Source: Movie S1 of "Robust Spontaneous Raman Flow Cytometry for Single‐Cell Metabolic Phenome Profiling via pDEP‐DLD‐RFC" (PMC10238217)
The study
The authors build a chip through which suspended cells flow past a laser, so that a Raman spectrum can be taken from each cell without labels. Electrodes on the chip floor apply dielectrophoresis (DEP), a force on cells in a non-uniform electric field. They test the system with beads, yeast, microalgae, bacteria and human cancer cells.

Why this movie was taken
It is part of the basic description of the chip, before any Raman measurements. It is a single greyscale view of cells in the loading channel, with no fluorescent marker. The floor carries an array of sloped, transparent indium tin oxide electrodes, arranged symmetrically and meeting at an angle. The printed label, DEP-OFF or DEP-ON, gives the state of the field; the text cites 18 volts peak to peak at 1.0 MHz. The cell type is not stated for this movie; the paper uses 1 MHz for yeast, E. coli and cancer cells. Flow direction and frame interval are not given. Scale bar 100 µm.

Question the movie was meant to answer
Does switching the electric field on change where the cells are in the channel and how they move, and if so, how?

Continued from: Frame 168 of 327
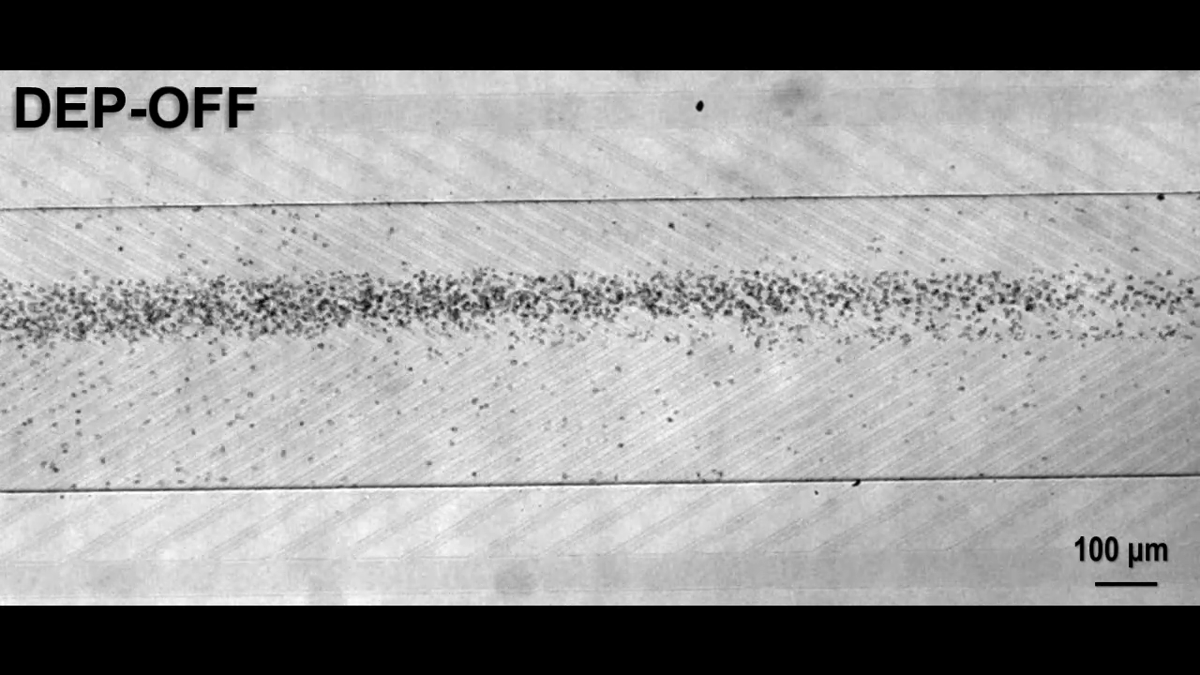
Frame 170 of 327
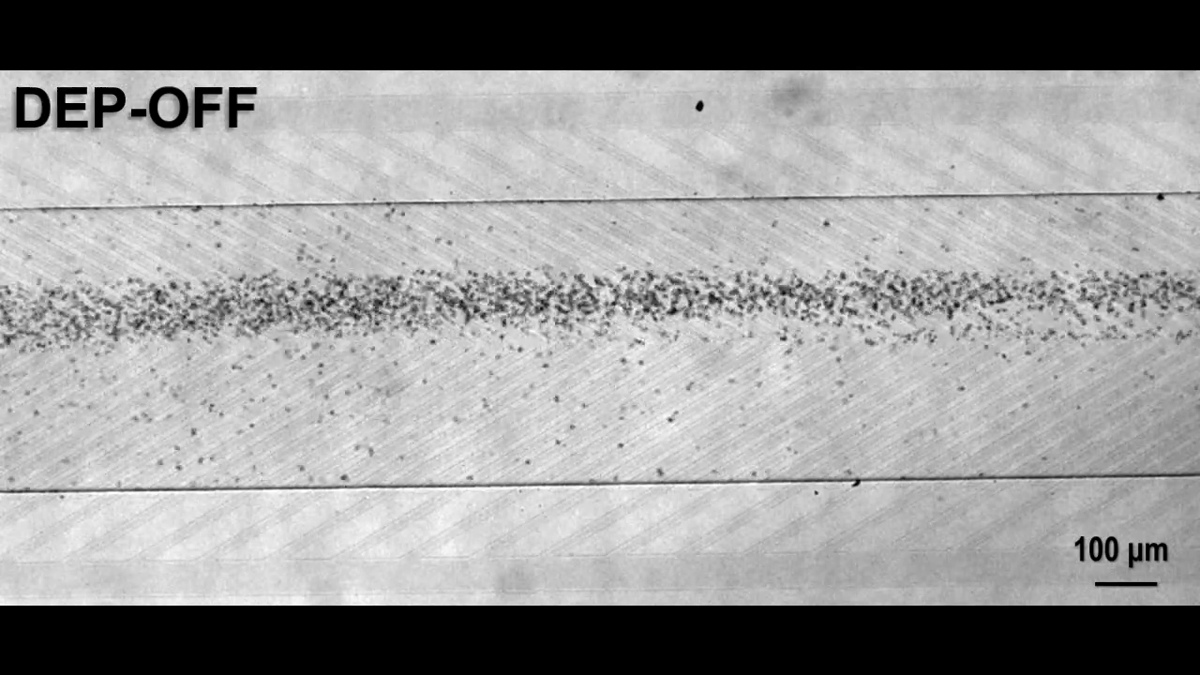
With the field still off, the flow is thinning the stream's supply upstream while carrying its denser part along the channel. At the upstream end the cells sit farther apart, yet the band stays about 110 µm wide, so it is not thinning by spreading sideways. Its trailing cells advance only about 50–70 µm in an ordinary step, against about 90 in the downstream half. The batch is therefore being drawn out by speed, probably by height in the channel, as well as fed fewer cells. Its far end fills in, and scattered cells grow more numerous between the band and the more distant wall. This strengthens the idea of a finite batch followed by unfocused cells.

The dark cell tracked earlier in the narrower lane moves about 250 µm, while another in the same lane upstream moves about 155 µm. Both keep their sideways positions, as laminar transport without a steering force predicts. Different heights probably explain the speeds. Both again take a doubled second step; allowing for skipped frames, the faster cell's pace has fallen by only about 5%, so my earlier per-frame speeds are only approximate.

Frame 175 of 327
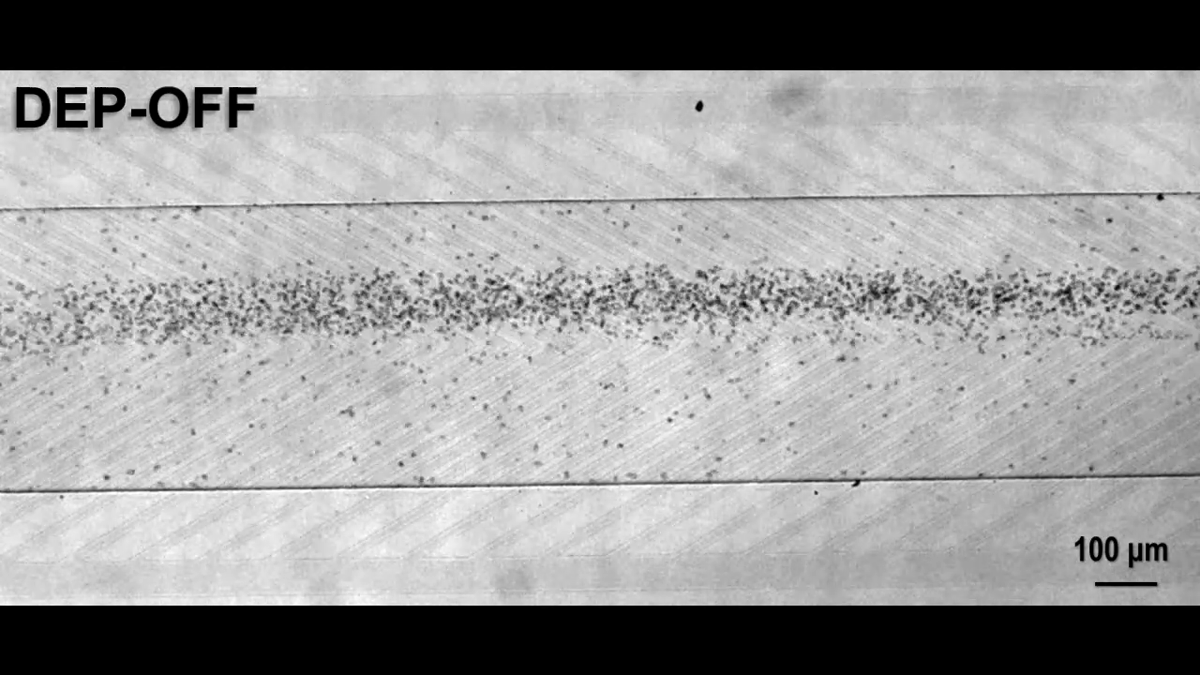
With the field still off, the flow is replacing the focused stream with a more evenly dispersed supply, because nothing gathers the incoming cells. The densest stretch has moved downstream, and the upstream third of the band is now loose enough to tell many single cells apart. Its outer margins stay about where they were. The lost density reflects fewer cells entering and the fast part of the batch running ahead, since upstream lane cells now advance only about 40–50 µm in an ordinary step against about 80 downstream.

Cells have spread along more of the narrower lane between the band and the nearer wall. A dark cell there, followed from before, moves about 450 µm and holds its lane, but its ordinary step shrinks from about 80 to 73 µm. Other mobile cells slow in the same way, while the slowest cells, along the midline, keep their 15–16 µm step. The flow is therefore probably steady and the cells are sinking toward slower liquid near the floor. Several cells in the wider lane advance about half as fast, probably because they already ride nearer the floor or ceiling, and one stays fixed. Despite these arrivals, the walls remain much less crowded than at the start.

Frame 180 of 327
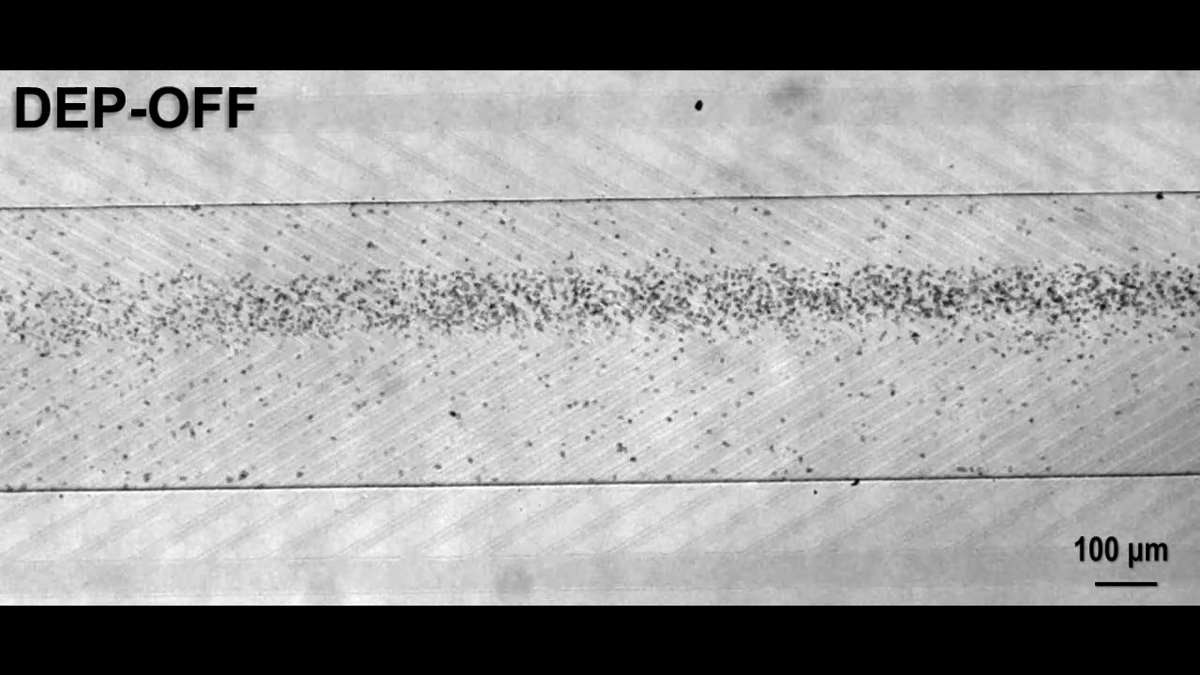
With the field still off, the flow is washing the focused batch out of view and the suspension is drifting back toward an even spread. The loose upstream part of the band now reaches about a third of the way along the channel, and the densest part lies near the far end. The band's margins blur there, as scattered cells grow more numerous on both sides. The old lane still carries the most cells, but its upstream cells advance only about 40 µm in an ordinary step, roughly half the pace farther downstream. The lane is thus increasingly made of slow stragglers, and recovery depends on fresh cells arriving from upstream, not on sideways mixing.

A dark two-lobed body in the wider lane advances about 120 µm per frame, with a doubled last step probably due to a skipped frame, and holds its lane. It turns end over end as it goes, as a budding cell or two joined cells would tumble in shear. Cells in that lane are therefore not all slow. A small group close to its side wall is nearly as fast, which suggests that height in a shallow channel matters more than sideways position. The walls remain far less crowded than at the start.

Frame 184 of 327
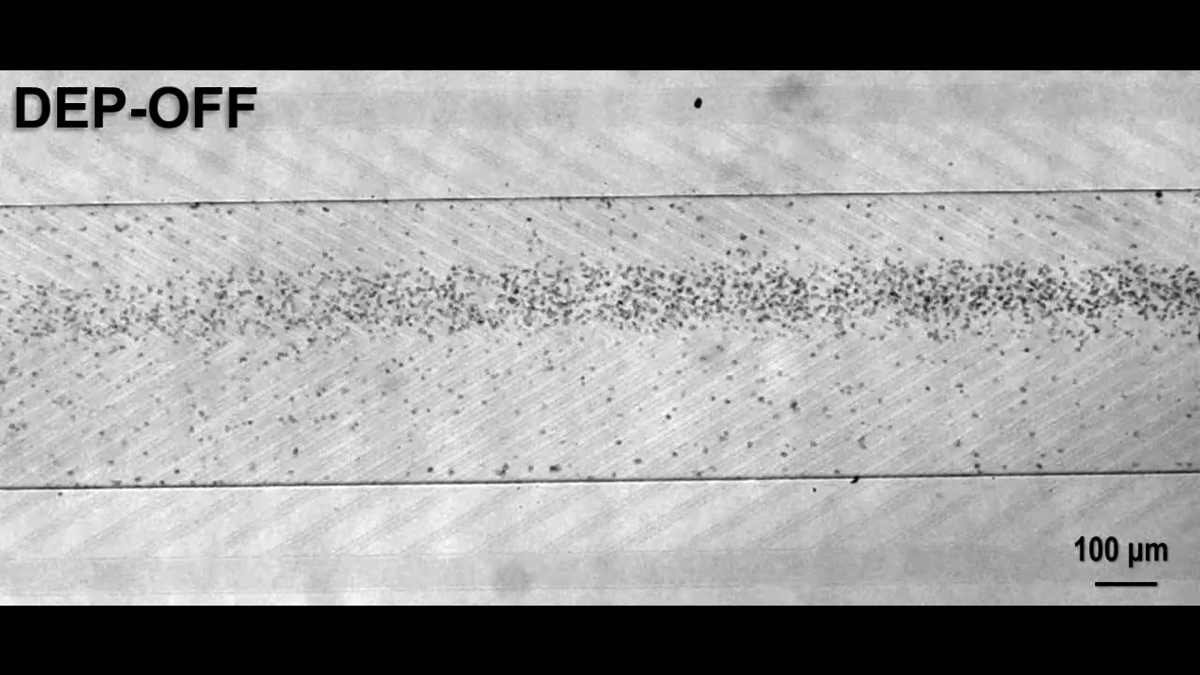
With the field still off, the flow keeps clearing the focused batch and refilling the channel with dispersed cells. The loosened part of the band now reaches about 40% of the way along, gaps open between cells in the middle stretch, and the densest part lies near the far end. The old lane keeps its place and still carries most cells. Upstream, its commonest step has fallen to about 20 µm, close to the pace of the file when the tips let it go, so many of these cells probably travel next to the floor after the faster ones have left.

The dark pair followed in the wider lane advances about 550 µm, with one doubled step again probably a skipped frame, and it holds its lane. The small group only about 20 µm from that side wall covers about 500 µm. In a shallow channel, flow slows only within roughly one depth of a side wall, so this group's speed strengthens the idea that height matters more than sideways position. It also weakens slow flow alone as the cause of the initial wall crowds, favouring uneven loading.

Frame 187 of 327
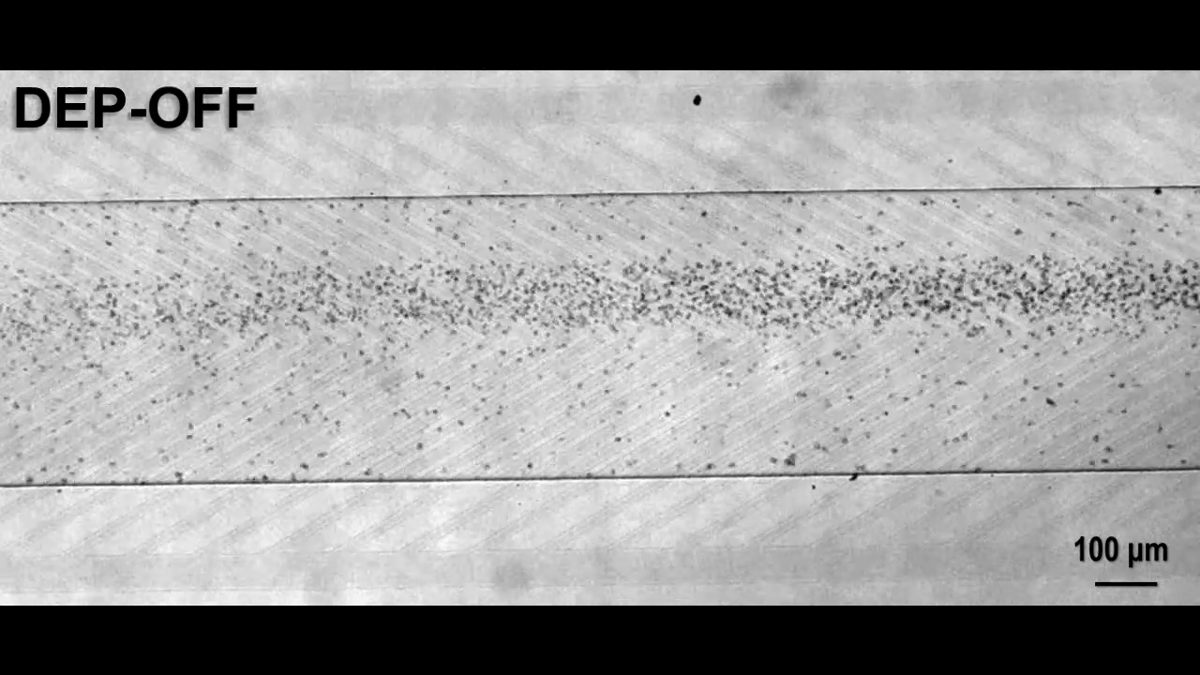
With the field still off, the flow keeps carrying the focused batch out of view, and the more dilute supply behind it fills more of the channel. The loose stretch has advanced by roughly 150–200 µm, so the densest remnant now occupies mainly the downstream half. The lane stays about 110 µm wide and in place, again with no sign of sideways mixing. Its upstream cells creep at about 18 µm in an ordinary step while those downstream move about twice as fast, so the batch is still stretching out along the channel.

The dark pair followed in the wider lane advances about 420 µm, with one doubled step that is again probably a skipped frame. It keeps its two lobes and keeps turning in the shear, so it is probably a budding cell or two joined cells rather than an overlap at different heights. The compact group beside that wall covers about 390 µm, nearly keeping pace. Neither body veers toward the midline, so the electrodes still exert no visible steering.

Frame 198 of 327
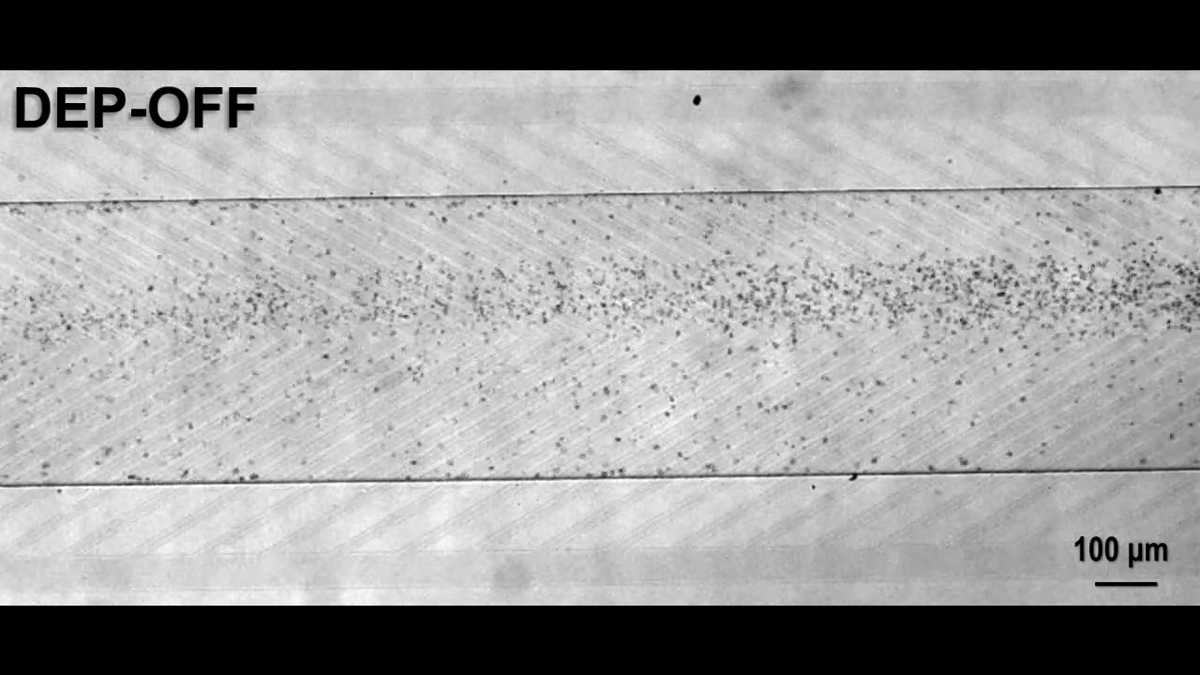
With the field still off, the flow has carried much of the focused batch out of view, leaving the suspension visibly closer to its unfocused state. The lane is now loose along roughly the upstream half, where single cells are well separated. Even its densest remnant, in the downstream third, shows gaps between cells. It keeps roughly the same width and place. Most upstream lane cells creep together at about 18 µm in an ordinary step, whereas the batch's front had run at about 100. The fast cells have therefore gone ahead, leaving a thin tail that probably travels next to the floor.

The cells now arriving include some travelling close to the walls. At the upstream end, a sparse row of cells hugs the wall beside the narrower lane, where only scattered cells lay before, and cells dot the opposite wall too. Since flow moves cells little sideways, they probably entered near the walls. This supports uneven loading, more than adhesion, as the origin of the first wall crowds, although slow near-wall flow could help cells accumulate there. Both walls remain far sparser than at the start, so recovery is incomplete.

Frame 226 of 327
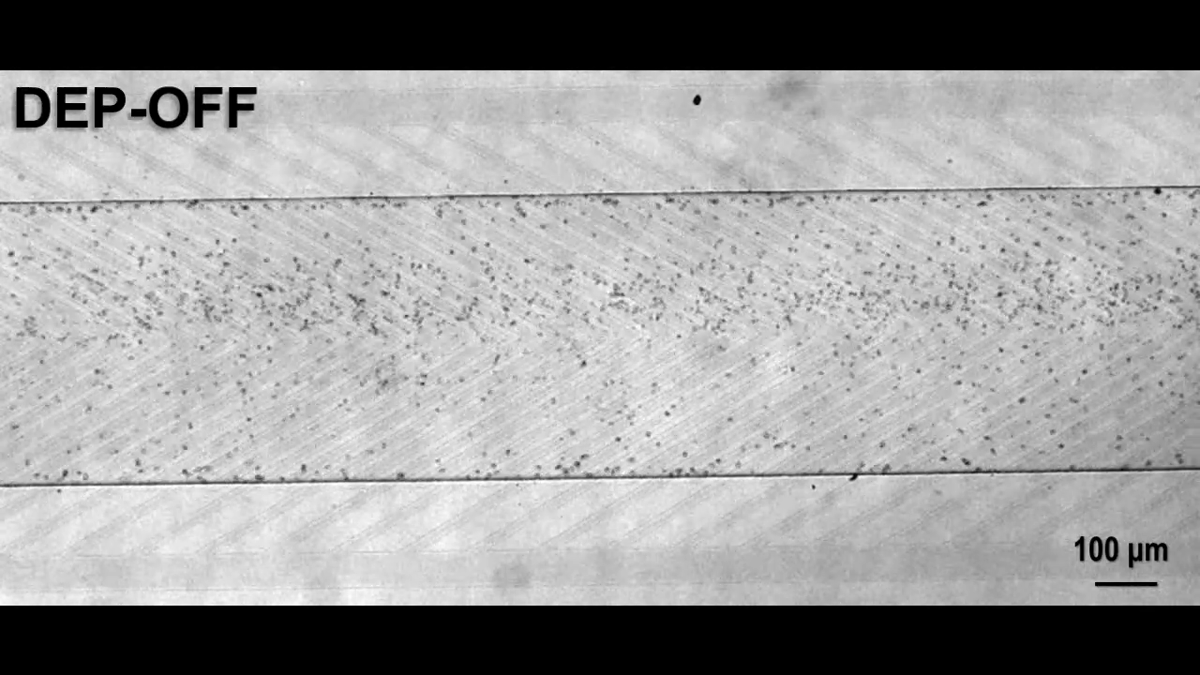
With the field still off, the flow has washed the dense remnant out of the far end, and the channel now carries a loose, unfocused suspension along its whole length. Downstream, where cells were packed closely, they are separated by clear gaps. Upstream the lane held nearly the same density for most of the interval and slips again only at its end, so the supply has not settled.

The commonest step in the lane is now about 16 µm along the whole view, and neighbouring cells keep their spacing as they go. They probably all travel next to the floor, at the pace of the file when the tips let it go. This slow tail is why a central excess outlasts the fast part of the batch.

The lane is also wider at the upstream end, roughly 150 µm or more, while downstream it remains closer to its earlier width. Because the broadening starts where cells enter, these cells probably arrive less tightly confined; sideways mixing would instead widen the lane as it travels.

The sparse row beside the narrower lane's wall now extends along most of the channel, and cells dot the opposite wall too. Those that can be followed keep moving. The walls remain sparser than at the start, so recovery is still partial.

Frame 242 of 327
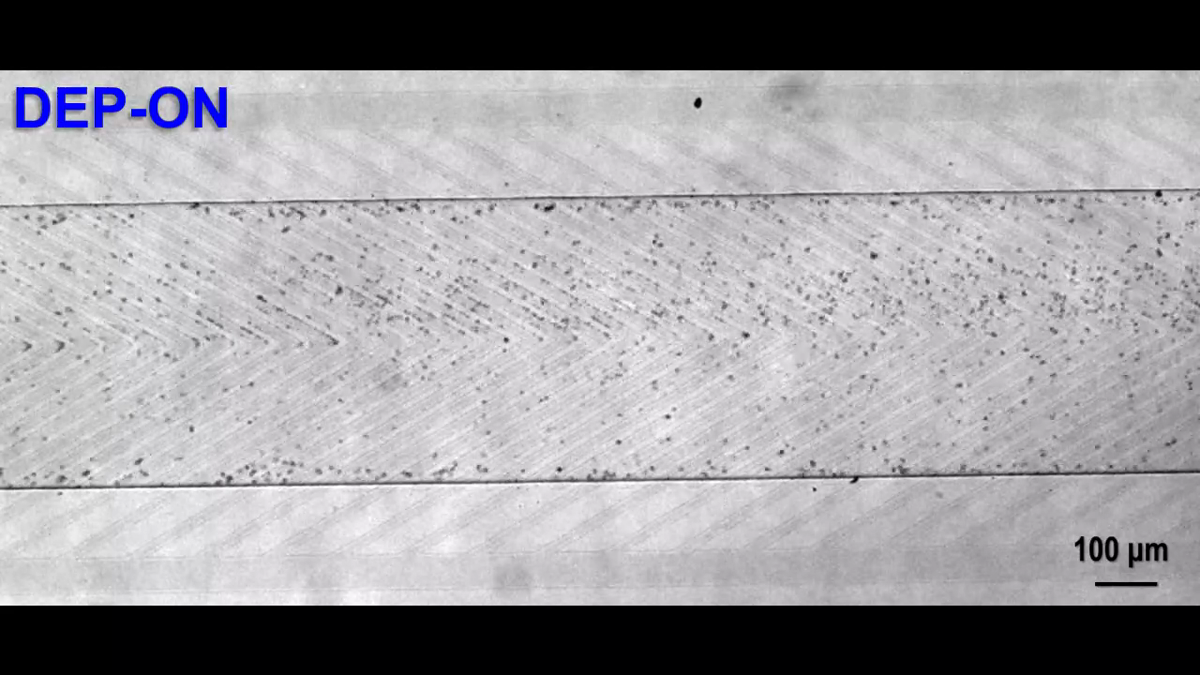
The electrodes are steering cells again, within a few frames of the field returning. Before the switch, the central lane kept thinning upstream. Under DEP-ON, upstream cells now line up in slanted rows along the electrode arms, and small dark groups sit at successive chevron tips about 55 µm apart, where the lane was diffuse just before. The same tips catching fresh cells shows the capture is repeatable and depends on the field.

Near the far end, cells in the lane are still scattered rather than in rows. Aligning needs only a short sideways step, so this lag is hard to explain by travel distance alone. Cells riding higher above the floor would respond less, but lane cells at both ends were moving at the same slow 15–16 µm step before the switch, so they probably lay at similar heights. A weaker effective field downstream is more likely, perhaps from voltage loss along the resistive electrodes.

Both walls remain occupied, as expected so early, because those cells have the farthest to go.

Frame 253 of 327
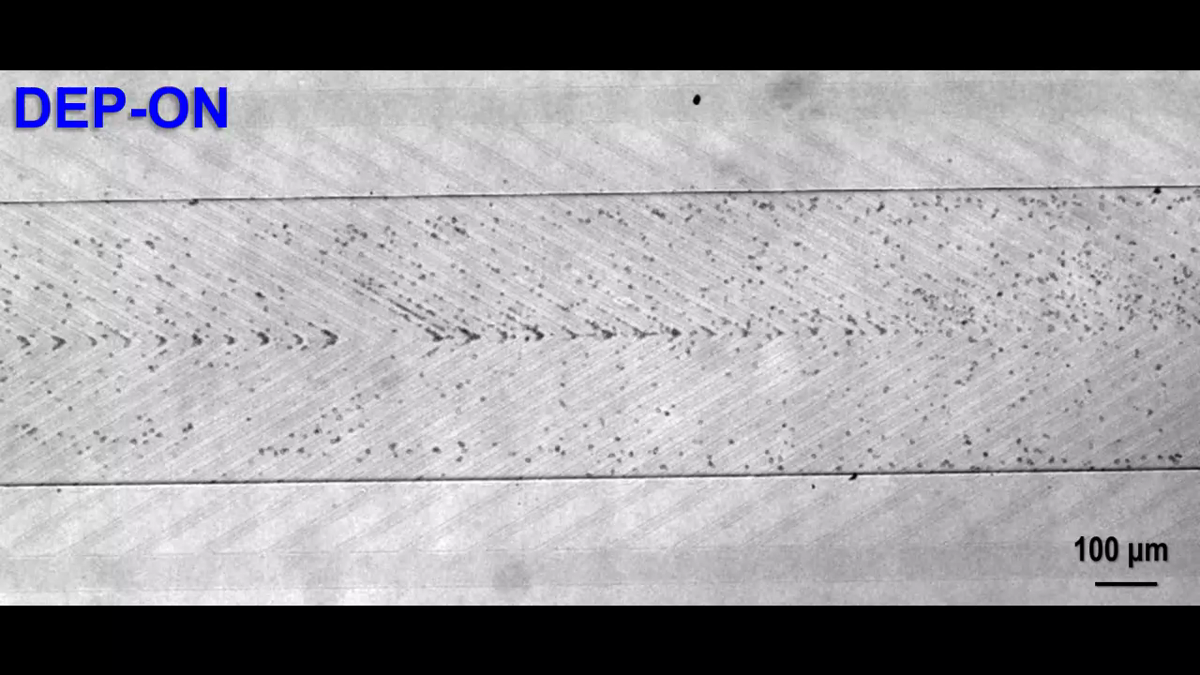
The field is steering the lane's cells down the electrode arms and collecting them at the midline. Clumps at the upstream chevron tips darken, and the file now reaches roughly three-quarters of the way along, fed mainly from the side where the lane ran. Cells near the far end remain scattered, but downstream tips keep gaining cells, so the response there is slower rather than absent.

The persistent gap, about 160 µm or three tip spacings long, now looks like two poorly working chevrons. Cells cross it without lining up, then crowd onto the first arms beyond it, where a dense slanted row stays in place while its tip fills. That supports a local loss of field, probably from a faulty electrode, over a shortage of cells.

Both walls are clearing from the upstream end again, with their cells now in loose bands tens of micrometres inward. Their release a second time further argues against firm adhesion.

